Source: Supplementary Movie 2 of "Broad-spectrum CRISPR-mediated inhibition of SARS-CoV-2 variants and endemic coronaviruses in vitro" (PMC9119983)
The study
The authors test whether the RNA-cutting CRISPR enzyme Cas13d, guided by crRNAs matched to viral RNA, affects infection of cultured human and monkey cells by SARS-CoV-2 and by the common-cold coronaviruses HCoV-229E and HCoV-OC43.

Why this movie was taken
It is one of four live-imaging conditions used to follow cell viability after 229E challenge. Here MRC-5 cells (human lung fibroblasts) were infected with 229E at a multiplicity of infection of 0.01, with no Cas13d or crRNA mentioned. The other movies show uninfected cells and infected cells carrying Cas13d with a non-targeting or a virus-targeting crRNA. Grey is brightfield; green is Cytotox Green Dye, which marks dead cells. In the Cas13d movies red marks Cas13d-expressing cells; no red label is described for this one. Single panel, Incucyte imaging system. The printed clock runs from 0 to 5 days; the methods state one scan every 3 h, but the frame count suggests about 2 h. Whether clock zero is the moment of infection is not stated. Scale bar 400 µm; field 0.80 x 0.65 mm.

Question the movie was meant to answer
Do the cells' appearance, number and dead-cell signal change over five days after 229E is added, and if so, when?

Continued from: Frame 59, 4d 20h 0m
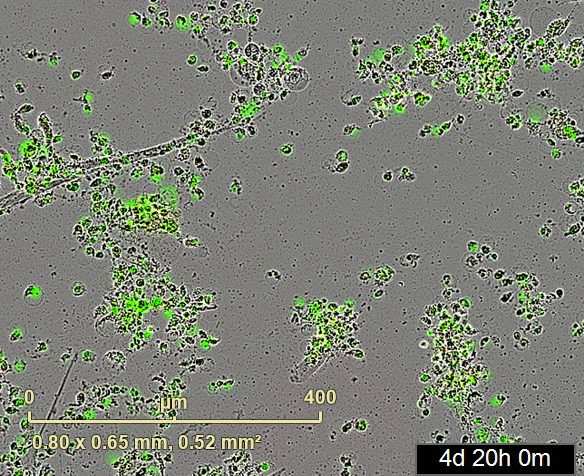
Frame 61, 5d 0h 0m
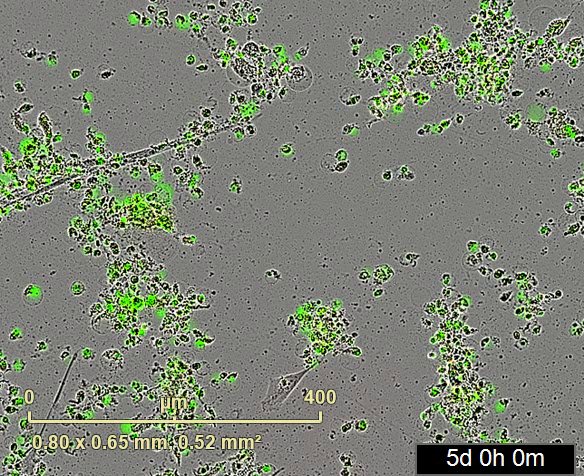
At least one fibroblast is still alive and motile at five days. The thin film trailing from the lower bundle's right cluster fans out by 118 h, and by 120 h it is a polarised cell about 90 µm long. It has a broad lamella over open substrate, a distinct central cell body (probably the nuclear region) and a tapered rear still joined to the clump, and it excludes Cytotox. Active respreading now explains the film better than passive stretching of a collapsed lamella. The cell may be uninfected, infected late or simply surviving; earlier extensions here failed, so this is not proof of recovery.

Tissue at the lower margin below the left cluster reappears as a dense vertical aggregate, so its earlier slide out of the field was not one-way; a failing anchor beyond the field may have let it recoil. The lower-right strand also loses its lower tail and compacts.

Cytotox-positive area still rises, from about 5.8 to 6.6% of the field, partly through tissue re-entering, so rupture continues. Overall, growth to about 56 h gave way to near-total loss of adhesion, with rupture lagging by a day or more. The uninfected layer is intact and confluent at five days, so 229E is the likely cause.

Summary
Fibroblasts hold their shape through adhesions and actomyosin tension, and Cytotox enters only once membranes rupture. 229E, by known biology, should start in few cells at this dose and spread over successive rounds. The sparse cells crawled, aligned and multiplied, with recurring rounded pairs consistent with mitosis, and were nearly confluent by 48 h. Early dye signal mostly came from dead remains probably carried by living cells, and faded as the layer closed; the clearest fresh death came at 56–58 h. Coverage peaked near 56 h, and from about 60 h cells turned dark and granular while almost all excluded dye. From about 66–70 h the layer pulled apart, and by 80 h many cells had rounded or retracted. Smooth spindles that outlasted their neighbours largely failed by 94 h. Afterwards, residual tension probably snapped strands and drew tissue into clumps, as at 98–104 h. Dye-positive area rose from about 0.07% of the field at 66 h to 0.6% at 80 h, 2.3% at 94 h and 6.6% at 120 h. By then scattered debris and aggregates remained, plus at least one spread, dye-negative cell. Virus itself was never seen.

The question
For this field, the movie clearly answers whether and when the cells change. Attached cover increased until about 56 h, granularity rose from about 60 h, and appearance and number changed sharply between 66 and 80 h; compare 56 h with 80 h. Cytotox rose later and was still climbing at 120 h, so it lags and undercounts damage, because many collapsed cells exclude it and clumping hides others. The companion movies make 229E the likely cause: the uninfected layer and the infected layer with virus-targeting crRNA stay confluent for five days, while the non-targeting one collapses over similar hours. That argues against crowding or nutrient loss. In other work, 229E also damages MRC-5 cells visibly by day 3 [PMC11218498]. Each condition is one field, clock zero may not be infection, and viral measurements are still needed to show when infection spread.

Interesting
Rounding often precedes dye entry, and some cells form clear balloons while others become lobed. This suggests loss of anchorage before rupture and perhaps several death routes. The lag is well supported, the routes are not. In other human cells, 229E causes lytic death partly through caspase-3-activated gasdermin E [PMC11209299], so caspase-3 and gasdermin E reporters, with inhibitors, are the first test here.

Granularity spread through the layer before any broad loss of adhesion or dye entry, and exceeded that of the uninfected layer at similar coverage. It could reflect viral remodelling of membranes or general stress; I am confident of the change, not its cause. Staining for viral RNA at 56–64 h would tell them apart.

A broad, thin sheet filled a gap by 64 h, turned granular by 80 h, and recoiled as one mass near 98 h. One clear, large nucleus at 60–66 h makes a very flat single cell likelier than a virus-fused syncytium. Nuclear and membrane labels, or mixing two differently labelled cell populations, would test it.

A polarised, dye-negative cell spread from a dead clump by 120 h. I am fairly sure it was alive, but unsure whether it was uninfected, infected late or resistant; earlier respreading failed. Longer imaging with a 229E reporter, and staining for viral RNA and aminopeptidase N, could distinguish these.

